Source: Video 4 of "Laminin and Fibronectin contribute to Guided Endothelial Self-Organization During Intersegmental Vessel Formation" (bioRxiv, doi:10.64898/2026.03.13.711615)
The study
The authors reduce the matrix proteins laminin and fibronectin in zebrafish embryos, image the trunk blood vessels and compare them with computer simulations, to test whether the matrix influences how endothelial cells form intersegmental vessels (ISVs). ISVs normally sprout from the dorsal aorta and grow dorsally between the somites.

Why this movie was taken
It is a live time-lapse of ISVs under combined perturbation. The embryo is a Tg(kdrl:EGFP) morphant, MO L14Fa: morpholinos against lama1, lama4 and fn1a. EGFP marks endothelial cells, shown here in white on black. Single panel, no control alongside. Imaged from 22 to 28 hours post-fertilization; 13 frames, so about 30 min apart if evenly spaced (inferred; no clock is visible in the first and last frames). Stated scale bar 50 µm, not visible in those frames. The caption gives anterior left, dorsal up, but the thick bright band runs vertically with sprouts to its right, so the clip may be rotated (unsure). Two white arrows are drawn on the image; the text does not explain them.

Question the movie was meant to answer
How do neighbouring ISVs grow, and how do they behave relative to one another, when laminin and fibronectin are reduced together?

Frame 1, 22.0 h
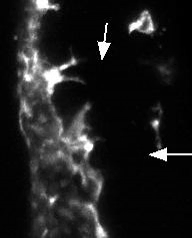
Endothelial cells along the trunk's axial vessels are at an early stage of ISV sprouting, and kdrl:EGFP outlines them. The labelled band looks too deep for the aorta alone, so it probably includes the vein in projection, with the aorta along its sprouting edge. Normally, VEGF from the somites selects tip cells, Notch signalling restrains their neighbours, and semaphorin–plexinD1 signalling keeps each sprout near a somite boundary. Tip cells then climb dorsally, trailing stalk cells, and later join same-side neighbours into the dorsal longitudinal vessel. Fibronectin at somite boundaries and laminin in basement membranes offer integrin-binding footholds. Reducing both tests whether sprouts still advance, and still keep to separate paths, when that scaffold is weakened.

At 22 h the sprouts are short and uneven. One bright cell at the aortic wall extends two diverging dorsal processes, as if sampling two directions. Its neighbour along the trunk sends a broad, fainter process slanting toward it, while a bright cell at that sprout's base has only fine, short protrusions. The two sprouts remain separate. Farther along, the axial endothelium forms an irregular meshwork, which could reflect poor assembly or simply overlapping vessels. Two sharp EGFP-positive cells lie isolated dorsally, with a blurred one between them at another depth. None visibly joins the aorta. ISVs arise on both sides of it [PMC6499541], so these could be far-side sprout cells, but their origin is unclear. The tissue at the arrow tips is still empty of endothelium. Without a control, none of this can yet be assigned to matrix loss.

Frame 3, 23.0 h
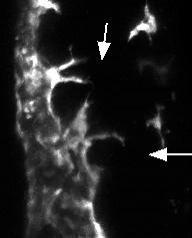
The second sprout now commits a process dorsally, so endothelial cells can still protrude and advance with both matrix proteins targeted. The fine protrusion at its base lengthens through the hour into a slender arm with a hooked tip, while the compact bright cell it came from thins out, probably as its cytoplasm spreads into the arm and along the vessel wall. The broad process beside it barely advances, leaving this sprout, like its neighbour, with two divergent fronts.

The first cell keeps both branches. Its more dorsally directed one thickens and reaches slightly farther, and its base draws out along the aortic wall. That branch's faint tip now curls toward a fine filopodium from the neighbour's broad process, narrowing the gap, though contact is not resolved. Weakened boundary cues could allow such convergence, but normal filopodial exploration could too.

The isolated dorsal cells change shape and put out spikes, so they are alive and active, yet still unconnected.

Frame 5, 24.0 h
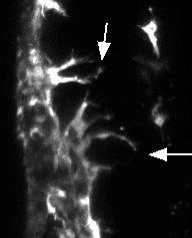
The second sprout keeps advancing but spreads its protrusive activity over more fronts instead of consolidating one leader. Its slender arm first straightens, then lengthens and arches dorsally, while the broad process beside it narrows as a new thin branch emerges from its flank and a short twig grows out beside its tip. Farther along the aortic wall, a short spike has grown into another fine process. Reduced matrix adhesion could leave these fronts poorly stabilised or guided, though tip cells normally explore with several protrusions too.

The first cell still holds both branches. The one that had curled toward the neighbour now extends a thin, beaded tip that bends away from it, so the convergence I noted at 23 h was probably exploratory. No contact is resolved.

Within the axial vessels, bright cells change shape between frames, one becoming compact and then a hook appearing nearby, consistent with active remodelling. The isolated dorsal cells also reshape but stay unconnected.

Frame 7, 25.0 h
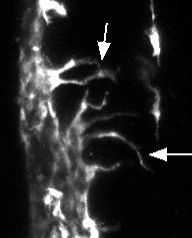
The endothelial cells keep extending, but each sprout still divides its growth among several fronts rather than settling on one leader. In the second sprout, the slender arm lengthens steadily but bends along the trunk axis instead of climbing straight. The flank branch reaches much farther dorsally, and the process farther along the aortic wall lengthens and curls. So protrusion itself remains robust; weak matrix footholds may be making direction and leader choice less stable, though no control shows this.

The first cell's more dorsally directed branch advances, its bright base thinning as its far end broadens. A fine filament now bridges toward it from the sister branch, perhaps closing a loop. Meanwhile, the neighbour's side twig lengthens and hooks toward this front, reopening the possibility of convergence, but a gap remains.

The sharp dorsal cells elongate along the trunk, the second mainly in the last half hour, when its process reaches the blurred cell between them. This alignment could precede a longitudinal connection, but they are not clearly joined. In the ventral part of the axial vessels, the bright hook has become a larger, intensely labelled cluster, perhaps cells gathering or moving into view.

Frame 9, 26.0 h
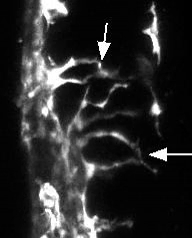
The endothelial fronts now converge and appear to link about three quarters of the way from the aortic wall to the dorsal level where neighbouring ISVs normally join. The process from farther along the aortic wall, which has its own bright base, straightens and extends dorsally. A gap remains at the half hour, but by 26 h it meets the arching slender arm, enclosing a loop. The arm's tip persists beyond the junction. The two bases are only about half as far apart as those of the first two sprouts, so the partners could be neighbouring ISVs, branches of one, or a left and right pair. In the first cell, the fine filament between sister branches has become a distinct bridge, supporting the loop closure I suspected. Such links normally start with filopodial contact and VE-cadherin junctions. Weakened matrix footholds may let fronts wander into one another, but projected overlap remains possible, and no control is shown.

The neighbour's side twig unhooks and runs dorsally beside the first cell's front, still without clear contact, while another sprout farther along the aorta extends a ragged process. One dorsal cell sends a spur toward the aorta. The other draws back its longitudinal process, then re-extends it by 26 h as its body compacts, so their alignment has not yet become a connection.

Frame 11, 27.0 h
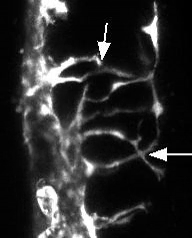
The endothelial cells now join into a dorsal network, the step that normally begins the dorsal longitudinal vessel, usually at about 28–32 h [PMC8380458; PMC8977097]. The two dorsal cells first reach toward each other along the trunk, appearing nearly linked by 26.5 h, so the alignment I noted at 25 h did precede a connection. The first cell's front and the neighbour's twig run side by side with a narrow gap at 26.5 h. By 27 h they merge just short of the dorsal strand, and their shared process joins it. This is the first apparent contact between these two sprouts, which were separate at 22 h. The flank branch also reaches the second dorsal cell.

Along the twig, a bright swelling moves dorsally as the stretch behind it thins, probably a cell body following its leading process. The second dorsal cell also extends to the loop junction, now a crossing of several arms, and a hooked spur grows from the arching arm just before that crossing. The lower link persists for an hour, favouring real adhesion over chance overlap. The first cell's bridge dims where it meets the sister branch but stays continuous.

Thus reduced matrix has not blocked extension or apparent anastomosis; the unusual feature is several routes feeding one network. The next sprout along the aorta also lengthens, as paired strands.

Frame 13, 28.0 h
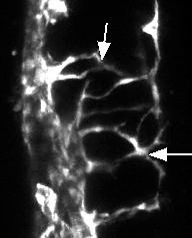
The endothelial cells now reinforce their meeting points and all but close the gap to the next ISV. The swelling on the lower limb of the loop moves dorsally into the crossing by 27.5 h, leaving that limb thin and faint. Bright material on the arching arm follows by 28 h, and the junction thickens. These are probably cell bodies moving along the processes, making it likely that the contact is a real attachment. In other zebrafish, a cell whose junctional hold at the aorta is released can likewise move up its ISV, leaving a single-cell stalk [PMC8380458].

The first cell's front and the neighbour's twig stay joined, and their merging point shifts back toward the aorta, as if the two processes were zipping together. The hooked spur from the arm reaches the second dorsal cell by 27.5 h, adding a small loop, while that cell's compact body spreads along the dorsal strand. By 28 h the outer process linking the crossing to this cell has a tip swinging past it, so that link may be loosening. The next sprout advances, its bright swelling moving dorsally, and its tip lies almost end to end with the arm's tip at the dorsal level; a faint gap remains. The first cell's bridge is still joined.

With both matrix proteins targeted, neighbouring sprouts extend but converge by several routes. Weakened boundary footholds could explain this, but without a control that stays inference. No lumens or flow are resolved.

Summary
Endothelial sprouts extend by leading protrusions, and cell bodies follow. Normally, VEGF drives the advance, Notch limits the number of leaders, and semaphorin–plexinD1 signalling with matrix footholds helps keep each ISV on its own path. Here, with laminin and fibronectin targeted, kdrl:EGFP shows short, separate sprouts on the axial vessels at 22 h and unconnected endothelial cells dorsally. By 24–25 h growth is shared among several fronts: the first cell keeps two branches, and its neighbour sends out a twig, a flank branch and an arching arm that bends along the trunk. At 26 h the arm meets a process from farther along the aortic wall, closing a loop about three quarters of the way to the dorsal level. By 27 h the first cell's front merges with the neighbour's twig, and their shared process joins a strand formed by the dorsal cells. By 28 h the loop junction has thickened, probably as cell bodies move into it, and the next sprout lies almost tip to tip with the arm. Extension and apparent anastomosis therefore persist, while the choice of a single leader and path looks weak. No lumen or flow is resolved.

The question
The movie answers partly. Under combined reduction, neighbouring sprouts still grow dorsally, but they branch, bend toward one another and appear to connect before and at the dorsal strand. The 22 h frame shows them separate, 24–25 h shows them diverging and bending, 26 h shows the loop closing, 27 h shows the first two sprouts merging, and 27–28 h shows these junctions persisting. The authors' caption describes two initially distinct ISVs making a direct lateral connection, which fits these contacts but does not name the pair. One arrow points at the loop junction and the other at the bridge between the first cell's branches, so they probably mark connections. The study's reporter embryos at 24 h, not matched controls, mostly show one ISV trunk per somite boundary, some ending in a fan of fine protrusions. Several protrusions at a tip are therefore not abnormal in themselves; separate routes and lateral links are the more unusual feature. Without a matched control or visible somite boundaries, I cannot assign the behaviour to matrix loss, or always tell neighbouring ISVs from branches of one ISV or from a left and right pair. Projected overlap could also mimic some contacts.

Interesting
First, endothelial cells sit dorsally before any visible sprout reaches them, then form the strand that sprouts join. One is blurred, so the group spans several depths. They could be far-side ISV cells, detached sprout cells, or have a separate origin. Their early isolation is fairly clear in this view; their origin is unknown. Photoconverting aortic endothelium before 22 h and imaging full z-stacks would test this.

Second, bright swellings move into the loop junction while the limb behind thins (27–28 h). Cells may be leaving their aortic root, as happens in rasip1 mutants when junctions at the sprout base are released [PMC8380458]. I am moderately sure of the movement, but not of the cause or outcome. A nuclear endothelial reporter with VE-cadherin, and imaging beyond 28 h, would show it.

Third, the first cell's sister branches bridge to each other from about 25 h and stay joined to 28 h. This could mean weakened self-avoidance, or two cells or depths overlapping, and I have low confidence in the cause. Mosaic membrane labelling with a VE-cadherin reporter, compared with controls and matrix rescue, would distinguish these.

